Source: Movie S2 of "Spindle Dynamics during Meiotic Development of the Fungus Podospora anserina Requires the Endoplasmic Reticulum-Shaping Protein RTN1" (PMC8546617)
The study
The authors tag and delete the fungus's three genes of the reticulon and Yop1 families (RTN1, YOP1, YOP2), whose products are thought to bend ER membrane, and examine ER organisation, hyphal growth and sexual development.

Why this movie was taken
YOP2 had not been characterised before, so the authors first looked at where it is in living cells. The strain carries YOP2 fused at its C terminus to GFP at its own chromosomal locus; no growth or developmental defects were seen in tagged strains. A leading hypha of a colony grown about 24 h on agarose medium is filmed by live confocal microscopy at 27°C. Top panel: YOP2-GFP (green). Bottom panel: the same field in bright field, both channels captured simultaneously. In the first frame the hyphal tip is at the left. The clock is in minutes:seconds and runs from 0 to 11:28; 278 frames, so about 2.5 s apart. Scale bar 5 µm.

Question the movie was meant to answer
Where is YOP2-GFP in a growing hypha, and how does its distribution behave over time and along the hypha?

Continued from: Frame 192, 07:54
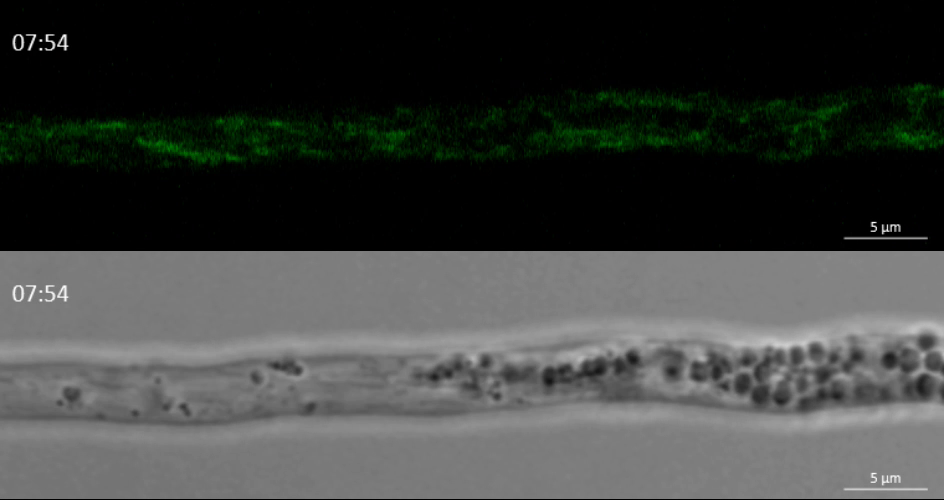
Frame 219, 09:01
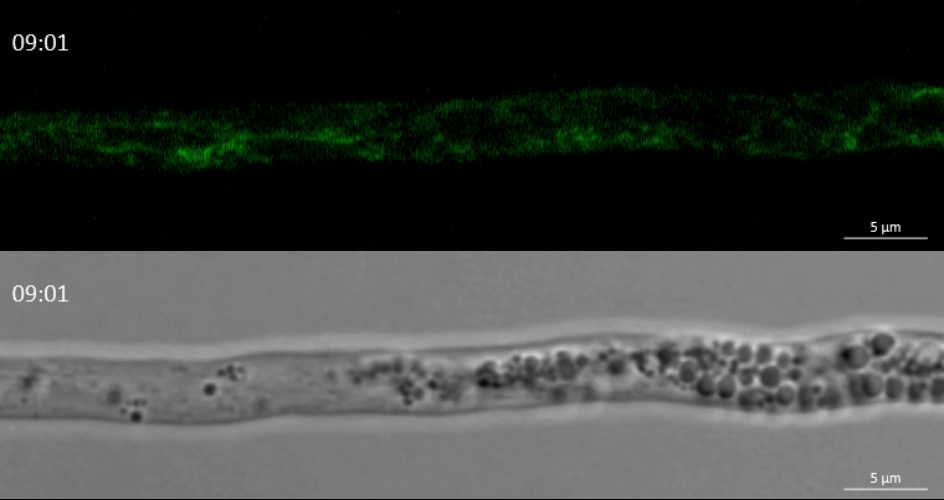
The hypha still carries its vacuole-like cluster tipward, while a YOP2-rich ER domain ahead stays put for over a minute, among the longest-held so far. The slanted strand settles along one wall by 08:07, draws into a compact focus by 08:39 and then broadens, with no net forward movement. The cluster's front closes from about 10 to 6 µm behind it, favouring local ER anchoring over drag by flow.

That front covers about 4 µm, some 3 µm of it by 08:27, then slows. The rear group advances about 3.5 µm, also faster before 08:27 (over 3 µm/min) than just after (about 2 µm/min), so the cluster stretches only slightly. The wall-side granule group I called nearly static moves about 3.5 µm, with a similar lull around 08:27-08:51. Roughly overlapping slowdowns suggest pulsed flow beneath individual transport.

Beside the drawn-out row, YOP2 stays strongest in the vacuole-poor cytoplasm and weak among crowded rear vacuoles. Overall dimming around 08:39-08:51 partly recovers, and the labelled outline is narrowed then and widens again by 09:01, so focus drift is likelier than protein loss.

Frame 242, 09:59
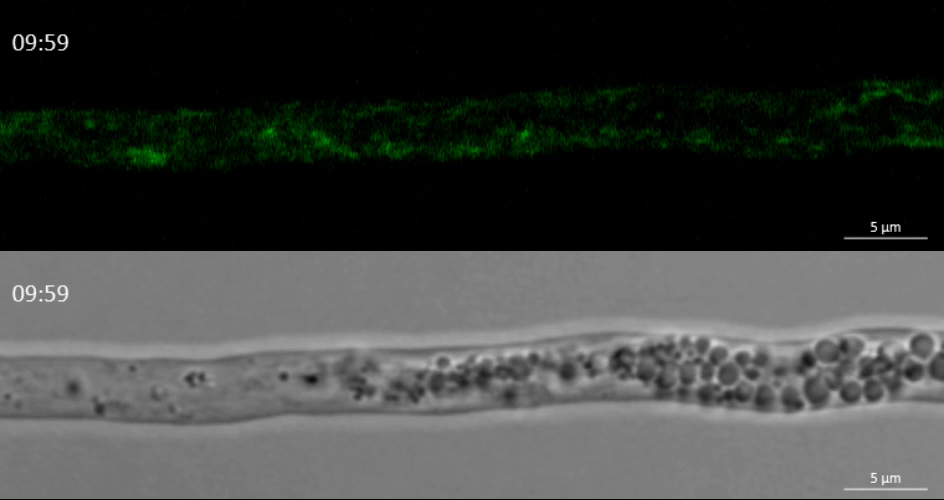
The ER now moves forward with its surroundings, so the anchoring I described was temporary. The YOP2-rich domain that had been held ahead of the cluster loosens into a rounded loop around 09:21. It then gathers again against the same wall by 09:31-09:39, and ends about 3 µm nearer the tip. A second dense domain, distinct by 09:11 just ahead of the cluster, also shifts about 3 µm before spreading into a slanted strand.

The drawn-out vacuole row advances about 3 µm, the rear vacuoles roughly 2-2.7 µm and granules farther ahead about 2 µm. These similar, fairly steady displacements favour shared bulk flow, although a few dark granules draw out ahead of the cluster, so individual pulling probably continues. Membrane exchange could also shift the ER foci without whole-domain transport.

Beside the row, YOP2 still fills the vacuole-poor side; its band strengthens by 09:39, moves forward with the row, then breaks into foci. Signal among the crowded rear vacuoles stays weak.

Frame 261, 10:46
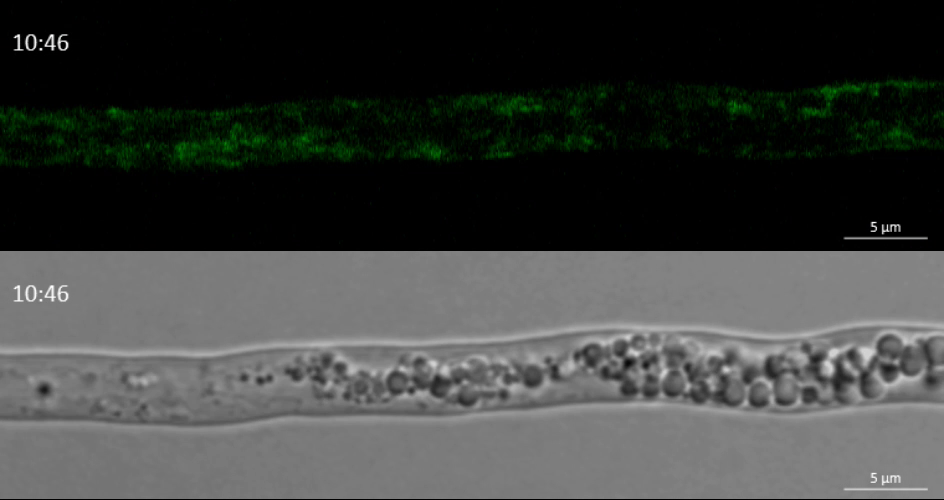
The hypha's cytoplasm moves tipward almost as a unit, and the ER shares that motion. The vacuole row and rear vacuoles each advance about 2-2.5 µm in 47 s, at a fairly even pace, and a dark granule ahead covers about 1.8 µm. The YOP2-rich domain against one wall keeps its identity until 10:38, drifting about 1.6 µm alongside that granule, which strengthens the case for ER carried by bulk flow.

Individual transport adds to this: one granule group jumps over 3 µm by 10:13 (above 10 µm/min), then hardly moves, suggesting a motor-driven run followed by tethering.

The slanted ER domain nearer the vacuoles gathers briefly, then disperses by 10:31, when a thin YOP2 strand runs along one wall past the rear vacuoles; it soon breaks into pieces. By 10:46 the wall-side focus is gone and a broader patch lies behind it, but the focal plane also shifts then, so this need not be remodelling. YOP2 remains weakest among crowded vacuoles.

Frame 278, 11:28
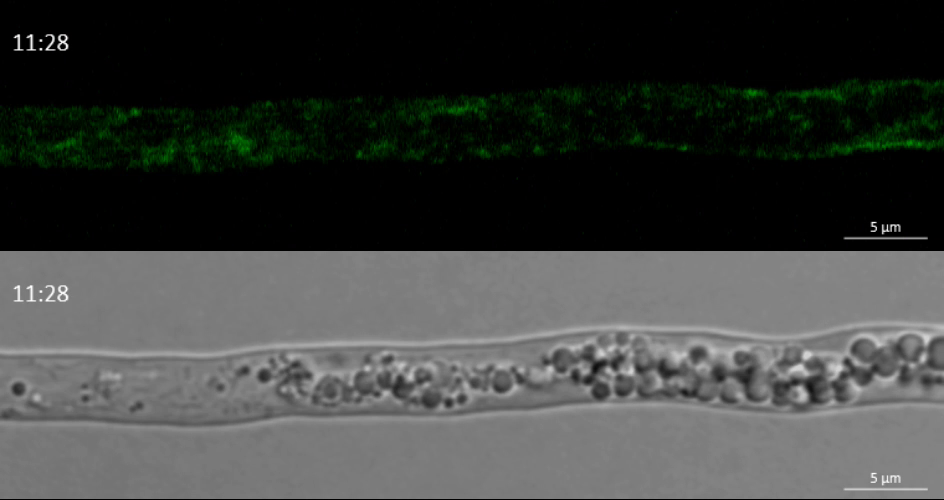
The hypha's contents still stream tipward almost as a unit: the front of the vacuole row, the rear vacuoles and a dark granule farther ahead all advance about 1.6-1.9 µm in 42 s, supporting shared bulk flow. ER beside the row broadly follows. A YOP2-rich patch opposite the vacuoles tightens by 11:01, then stretches into a strand while shifting forward by 2 µm or more.

At the far rear, YOP2 builds a sharp double strand by 11:13 along the wall free of large vacuoles, while signal stays weak where vacuoles pack the full width. ER is thus not sparse in old cytoplasm generally; it probably bundles wherever vacuoles leave a channel, though membrane entering focus could contribute. Toward the tip, the broad patch breaks up by about 11:06, and a compact one is present nearby at 11:28.

Over the whole movie, YOP2 marks a continuous, ER-like network, densest near the apex early on, that persists along the hypha while its local domains keep gathering, drifting and dispersing.

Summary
The hypha grows by adding surface at its apex, while ER and organelles behind supply or follow that growth. The apex advances at nearly 4 µm/min until it leaves view at about 00:54; later growth is inferred.

YOP2 marks an ER-like network along the whole field, densest in the apical 10 µm or so. Its patches gather, hold against the wall and disperse within tens of seconds (0:00-01:26), so the rear limit of the dense zone jumps tipward in steps. As the tip moves on, this zone is replaced by finer network, then changing strands and bundles (02:31-05:52). One domain stays put from about 07:54 to 09:01, then shifts forward.

Vacuole-like bodies travel tipward about 30 µm during the movie, with a faster spell (4-5 µm/min after 02:01) and a near-halt (03:48-04:18) in which neighbouring ER also stops. From about 05:25 they move mostly as a block at about 3 µm/min. Their average, about 2.6 µm/min, is below the measured tip speed. Bulk flow plus motor transport and tethering probably explains this. ER concentrates in the cytoplasm the vacuoles leave free.

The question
The movie answers the question partly. YOP2-GFP occupies a dynamic, ER-like network throughout the visible hypha, including the apical dome. It is brightest near the apex at 0:00 and in tip-proximal cytoplasm at 01:26. It forms no lasting dot at the extreme apex, unlike RTN1-GFP in the study's Movie S3. Farther back it forms changing foci and strands (05:23, 07:54), and wall-side bundles beside vacuoles (11:28).

ER identity rests on appearance, since there is no second ER marker. The apex itself is seen for less than a minute, because the field is fixed. Later dimming mixes distance from the tip with bleaching and focus drift, which is strongest around 07:54-08:51. YOP2's function is not tested.

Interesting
1. Two ER foci appeared about 10 µm behind the apex, held against the wall and dispersed (0:00-01:26). They could be temporary ER-cortex attachments or concentrated YOP2. Confidence is low to moderate. Fast z-stacks following the tip, with a luminal ER marker, would separate membrane gathering, YOP2 enrichment and focal change.

2. Strong ER bands run opposite vacuoles, most clearly in the first 3.5 min and less so later, with weak signal where vacuoles fill the hypha (11:28). Vacuoles may squeeze ER into channels. Confidence is moderate for the association, low for the cause. Imaging ER and vacuole dyes together while altering vacuole size would test it.

3. Vacuoles move together, speed up and halt, yet lag behind the measured tip speed, while one granule group exceeds 10 µm/min (10:13). Flow may set a baseline, with motors and tethers acting individually. Confidence is moderate. Inert tracer particles would measure flow; microtubule or actin inhibitors, motor mutants and osmotic shifts would separate the contributions.

